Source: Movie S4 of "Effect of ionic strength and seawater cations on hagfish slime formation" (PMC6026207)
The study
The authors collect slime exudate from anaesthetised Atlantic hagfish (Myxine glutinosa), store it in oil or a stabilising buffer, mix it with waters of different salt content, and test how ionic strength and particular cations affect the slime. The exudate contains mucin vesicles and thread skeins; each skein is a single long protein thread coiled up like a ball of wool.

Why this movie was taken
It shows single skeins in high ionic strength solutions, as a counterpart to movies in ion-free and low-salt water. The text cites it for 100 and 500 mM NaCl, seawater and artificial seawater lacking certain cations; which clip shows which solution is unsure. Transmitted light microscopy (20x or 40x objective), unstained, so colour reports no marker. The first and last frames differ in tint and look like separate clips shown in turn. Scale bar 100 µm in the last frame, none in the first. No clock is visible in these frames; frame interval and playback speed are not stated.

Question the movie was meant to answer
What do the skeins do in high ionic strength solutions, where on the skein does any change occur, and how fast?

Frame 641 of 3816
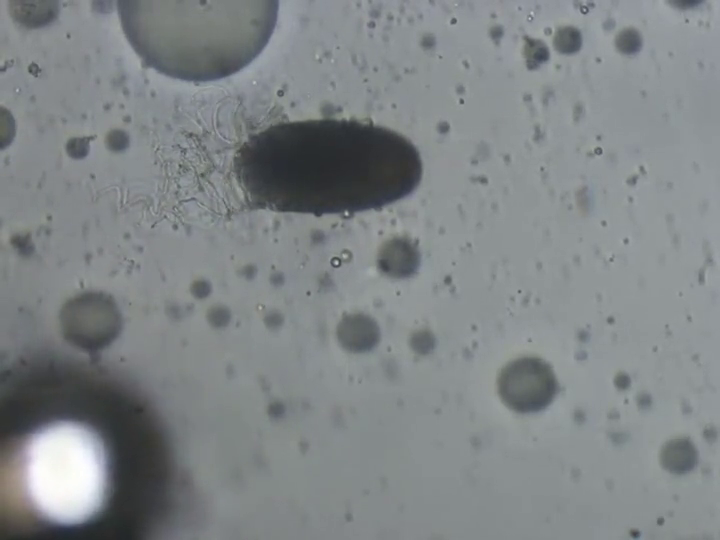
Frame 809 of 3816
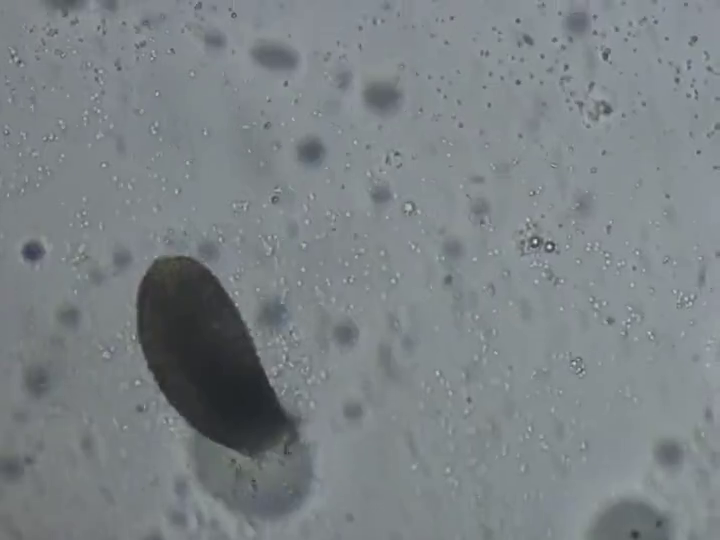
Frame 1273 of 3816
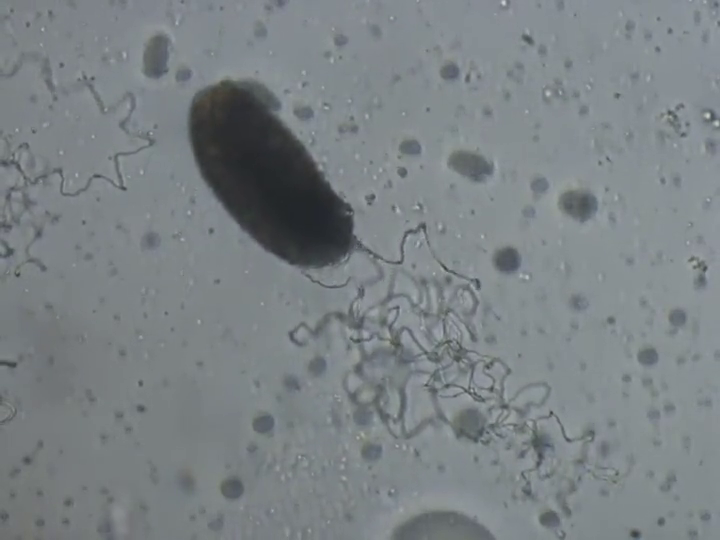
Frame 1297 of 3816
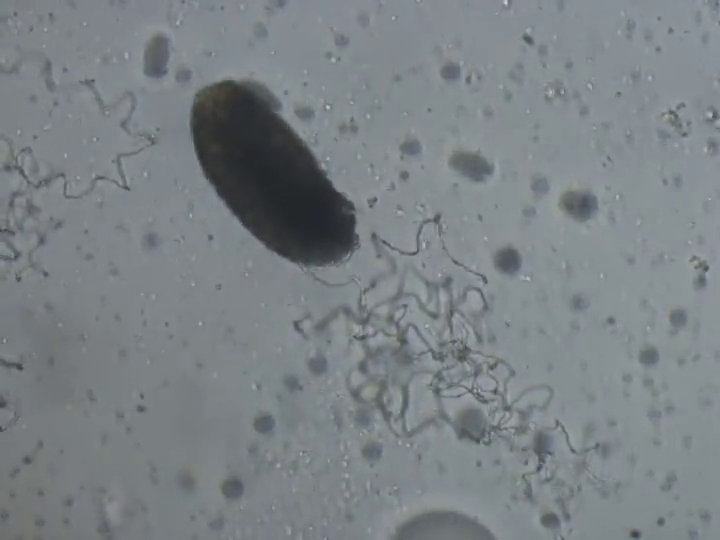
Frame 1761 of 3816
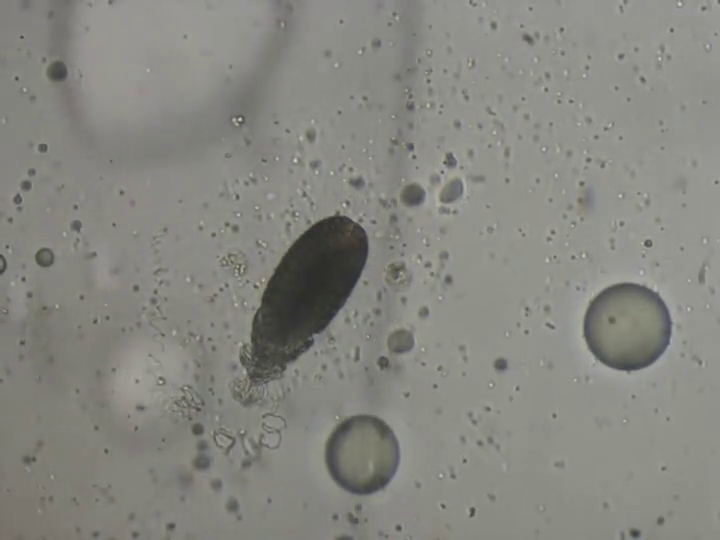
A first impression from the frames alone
Skeins peel from one end only, usually the narrow one, whichever cations are present. Seen: in every clip where release can be followed, the first loops leave one end, and the opposite end stays smooth and packed to the end of the clip. This holds after the cards for 100 mM NaCl, 500 mM NaCl, no K+/Na+ and no Ca2+/Mg2+. Established: published work on fresh skeins of this species reports unravelling from the apical end. Inference: the polarity belongs to the skein (disordered apical coils, or thinner or more soluble glue) and not to a particular ion. An alternative is that leftover storage oil shields the flanks and far end from water. Some onsets were missed, and orientation is unmarked.

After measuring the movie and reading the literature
Hagfish skeins unravel from one end in salt
In seven of eight coiled hagfish slime threads filmed in salty solutions, thread comes off one end while the opposite end stays packed (the eighth stays shut), and the paper that made the movie already says so.

Hagfish thread skeins are ellipsoids of one coiled thread. The first reader noted that in salty solutions they open from one end, usually the narrow one, whatever cations are present. What is missing comes first: nothing in the movie marks apical and basal ends, no skein is shown oil-free, and solution is not delivered to a chosen end, so the cause is untested.

The one-end pattern is in the pixels. The cards name 100 mM NaCl, 500 mM NaCl, and artificial seawater without K+/Na+ or without Ca2+/Mg2+. Seven of eight skeins release thread, all seven from one end when release is first visible; the eighth never opens. Loop texture is higher at the releasing end, for example 36 rising to 96 with the far end at 20-22 in a no-Ca/Mg skein, and 71-106 against 21-27 in 500 mM NaCl. The measure fails in some frames: one 100 mM skein shows no difference in two of six, and another is reversed early, where debris lies at the far end.

The narrow-end part rests on three onsets, three of three: 62/71, 50/68 and 37/47 px. None is in 500 mM NaCl or the solution without K+/Na+. The other four were open when first shown.

In the last clip the open end changes side within seven frames; the skein most likely turned over. Later, loosening runs along most of its flank.

The other movies repeat the starting end: tapered end first in four of four shape-resolved skeins in Milli-Q and 10 mM NaCl. They also limit the claim. In 10% seawater, two of four skeins loosen all over, so confinement to one end fails at low ionic strength.

The best explanation is skein polarity, the apical end freeing first, with ionic strength limiting the spread. Apical coils are disordered and the nucleus lies as a basal disc. Oil shielding is weaker, because buffer-stored skeins opened by trypsin also start apically. First contact with solution was not measured and stays possible. Equating narrow with apical is inference.

None of this is new. The source paper says of this movie that high ionic strength solutions, including seawater lacking certain cations, gave controlled unraveling 'only from the apical end', shows it in Fig 3 and draws it in Fig 7. What remains is end widths and counts: a real result, already reported by its authors.

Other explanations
1. Leftover storage oil shields flank and far end (about 8%). For: exudate was stored in MCT oil or CP buffer and droplets surround several skeins. Against: buffer-stored, trypsin-treated skeins also open apically, a different agent. Not excluded skein by skein in this movie.
2. The end first met by solution opens, or flow pulls the exposed end (about 8%). For: front and flow are uncontrolled, and front arrival was not measured. Against: tapered end first in 7 of 7 shape-resolved skeins lying at differing angles across three movies' solutions; the same end stays packed after a displacement.
3. Tip geometry alone, faster wetting of a sharper tip (about 4%). Not separable here; near-equal-ended skeins also release from one end, but were already open when first seen.

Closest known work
Nearest: PMC6026207 (source; passages opened): same finding, same movie. Left as new: only the end-width numbers and skein counts.
PMC5550916 (passages opened): old buffer-stored M. glutinosa skeins in trypsin unravel starting at the apical end, like fresh ones; differs in agent and no ion series in the passages read.
PMC4931674 (passages opened): disordered apical coils, tapered thread, basal disc nucleus; structural, no ion test in the passages read.
PMC12752651 (passages opened): synthetic coiled fibres, adhesive and flow; no apical-end test in the passages read.
Bernards et al. 2014, J Exp Biol: cited by these papers; not found by search, not opened.

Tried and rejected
Apparent reversal of the open end in the last clip (3697 vs 3704): not taken as two-ended opening, since one end is frayed and the other packed, as expected if the skein turned over between kept frames. Apparent blunt-end opening in other3 at 331: stepping 265-331 shows the narrow lower end opens at 289 and the skein then turns. Body length as a release measure: uninformative, changes small and mixed with swelling. Width measurements at 1331 and 1919 were spoiled by a shadow and a bubble edge, and the script failed on other2 frame 1501; not used.

